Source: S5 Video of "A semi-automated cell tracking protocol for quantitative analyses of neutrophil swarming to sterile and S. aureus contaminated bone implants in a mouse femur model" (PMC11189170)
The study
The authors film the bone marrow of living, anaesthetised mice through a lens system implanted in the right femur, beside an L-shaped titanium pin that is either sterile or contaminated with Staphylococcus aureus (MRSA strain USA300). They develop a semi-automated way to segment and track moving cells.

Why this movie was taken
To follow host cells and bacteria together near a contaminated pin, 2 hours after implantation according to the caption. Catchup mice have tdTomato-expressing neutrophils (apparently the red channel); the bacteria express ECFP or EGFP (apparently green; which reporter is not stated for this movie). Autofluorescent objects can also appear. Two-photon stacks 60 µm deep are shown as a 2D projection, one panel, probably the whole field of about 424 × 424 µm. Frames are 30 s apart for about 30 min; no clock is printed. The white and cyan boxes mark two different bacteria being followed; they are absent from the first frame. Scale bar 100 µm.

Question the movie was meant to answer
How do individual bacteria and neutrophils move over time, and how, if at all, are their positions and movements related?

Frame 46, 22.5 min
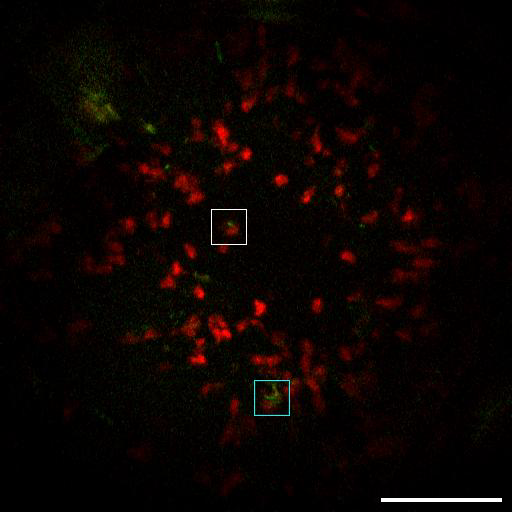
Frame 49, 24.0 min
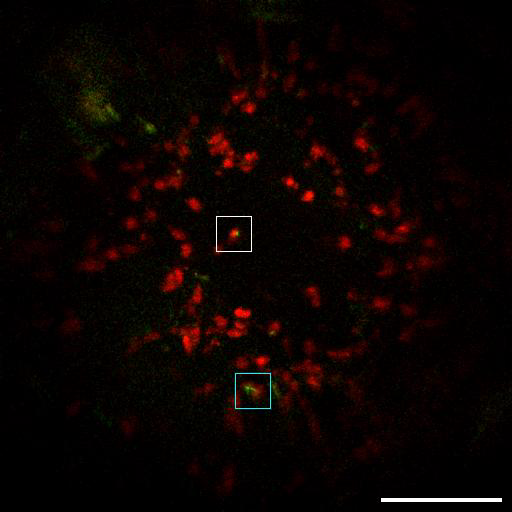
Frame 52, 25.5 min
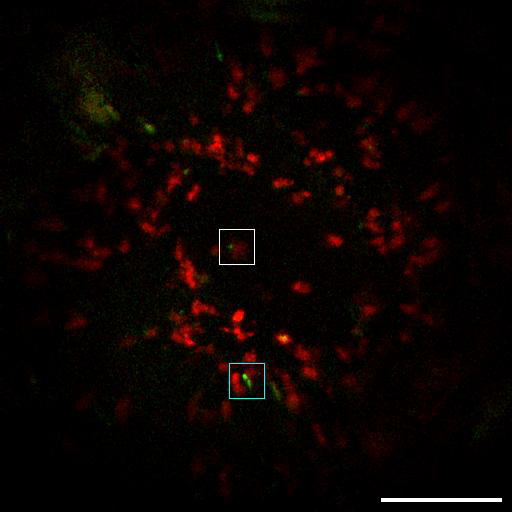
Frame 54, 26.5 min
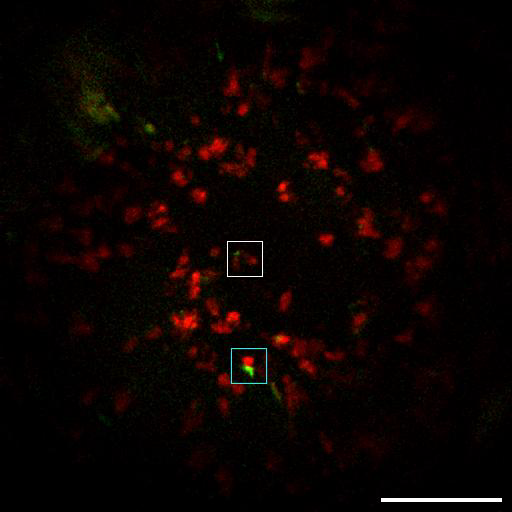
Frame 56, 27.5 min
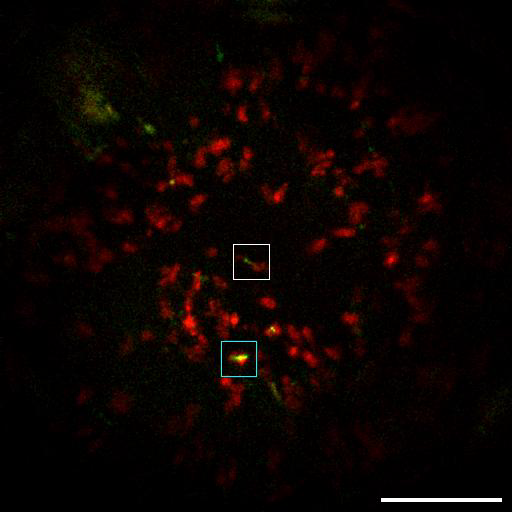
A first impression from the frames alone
Neutrophils gather from several sides over stationary bacterial puncta and form a dense, partly ring-like group. For the first two thirds of the movie neutrophils visited this site singly and contacts elsewhere were brief. After about 22 min cells closed in from above, below and the lower rim, and the group held together to the end, about 40 µm across. The notes measured coverage within 25 µm rising from about 16% to 45%, the largest local rise in the field. Swarming is known around bacteria and around damaged tissue, so the cue is inferred. The densest part lies nearly 20 µm to one side of the puncta, toward the lower bacterium, so the group may not be centred on the bacteria it covers.

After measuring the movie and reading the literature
Neutrophils crowd a few fixed bacteria-like specks
In one film, white blood cells crowd over and then beside a handful of fixed, bacteria-like specks next to a contaminated implant, but this was seen once, and comparable or smaller crowds in other films, two beside sterile implants, leave open whether the specks drew them.

The tests that would settle the cue come first: they are missing or unfavourable. There is no depth, no death marker and no blockade, and no other movie shows bacteria. One sterile field matches this movie's best local rise at a relative threshold (0.31 each), and another exceeds it at a fixed one (0.54 against 0.48), although drawn tracks inflate those values and the sterile clumps look smaller. S4 is the same recording. So this is one event in one recording.

The event itself is there. Neutrophils hunting in tissue sometimes stop wandering and crowd together, which is called swarming. With drift removed, neutrophil cover within 25 µm of the fixed specks stays at 5-10% for about 17 min and climbs to 40% by the end. The local gain is the largest in this field, but not across movies: an infected S1 field equals or exceeds it.

Its shape differs from the first description. One subgroup lay some 40 µm to the right at frames 45-48 and another over the specks at 51-53; they merged near the end into a mass close to 60 µm across. Cells covered 90-96% of the middle of the specks in frames 53-55, then the densest part moved about 16 µm aside. Arrival from several sides was judged by eye, and a ring cannot be established from a projection.

Nearby cells drifted inward, but only two of eight shell-and-window tests fell below 5% of control points, and the drift was already as strong in frames 16-30. It is weak support for a cue that switches on late.

A dim, speckled red object settled over the south-eastern specks about ten minutes beforehand. This resembles the arrested pioneer neutrophil of fish wounds. However, seven other spots at least as persistently occupied gathered few neighbours, so one of eight fits. That it was a dying or signalling neutrophil is untested. Direct attraction by the specks fares no better: one of seven green-dominant sites reached 40% cover, and an earlier clump formed beside a yellow body.

The source paper describes swarming through motility. Its Fig 1 appears to show this group as a segmentation example, without comment; Fig 2 and the embedded supplementary images were not opened. The nearest known work is swarming to S. aureus particles and laser damage in mouse lymph node. What remains new is the timing and geometry of a single crowd. I would call it an ordinary swarm-like gathering with an unidentified trigger.

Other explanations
1. Puncta draw cells directly, about 15%. For: cells mass on them; peak gain is 5.6 µm from one. Against: six other sites with red/green ratio below 0.85 peaked late at 31, 20, 17, 15, 7 and 5% cover, so 1 of 7 such sites reached 40% (the 31 and 17% sites overlap the puncta's surroundings); northern puncta stayed bare in frames 21-48; the final centre moves off. Whether any speck is a bacterium is untested.
2. Clustering unrelated to the puncta (spontaneous or injury-driven) that falls there by chance, about 25%. For: an earlier clump at x 285, y 361 reached 37-40% beside a yellow, probably autofluorescent body; sterile S1 matches the main rise at the relative threshold and sterile S2 exceeds it at threshold 40; the site was picked afterwards. Against: sterile clumps look smaller and carry overlays.
3. Apparent crowd from stacked depths (60 µm projection), or laser injury, about 15%. Against stacking: cells deform, touch and merge in sequence. Neither is tested; laser injury would still give a real swarm.
4. Remaining 10%: other cues. Supply from the lower right is plausible (31 to 16% there as the puncta site rises) but cells were not followed across.

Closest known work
Nearest: PMC4401519 (opened, passages): mouse lymph node, two-photon; neutrophils swarm after inactivated S. aureus, swarms accumulate particles carried by neutrophils, and laser damage also triggers swarms. Same: mouse, S. aureus, swarming. Differs: organ, killed bacteria, particles carried in and not fixed.
PMC8298094 (opened, passages): zebrafish wounds; a non-motile pioneer neutrophil is the focus of a swarm and releases chromatin; neutrophils also cluster to S. aureus. Same: arrest before convergence. Differs: species, with fate markers absent here.
PMC7372224 (opened, passages): zebrafish wound swarms, calcium alarm and LTB4. Differs: mechanism tested.
PMC7593243 (opened, one passage): implant S. aureus imaging; no swarm passage found.
PMC11189170: source, opened.
PMC6856356, PMC10777075, PMC13556241: abstracts only.
Left as new: one unreported timing and geometry (on the puncta, then beside them) in bone marrow by a contaminated pin.

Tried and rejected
Drift as cause: the gain survives correction. Threshold choice: site stays top at 40, 60, 80, 110. Global brightening: too small. General attraction to green sites: 1 of 7. Arrested cell as sufficient trigger: 1 of 8. Absence by sterile pins: not so. Cyan-boxed bacterium as cue: it approached from 125 to 36 µm but was still outside as the group formed, so it is not shown to matter. S4 as replicate: same recording. My first draft put the pioneer reading at 60%; the persistent-spot count does not allow that.

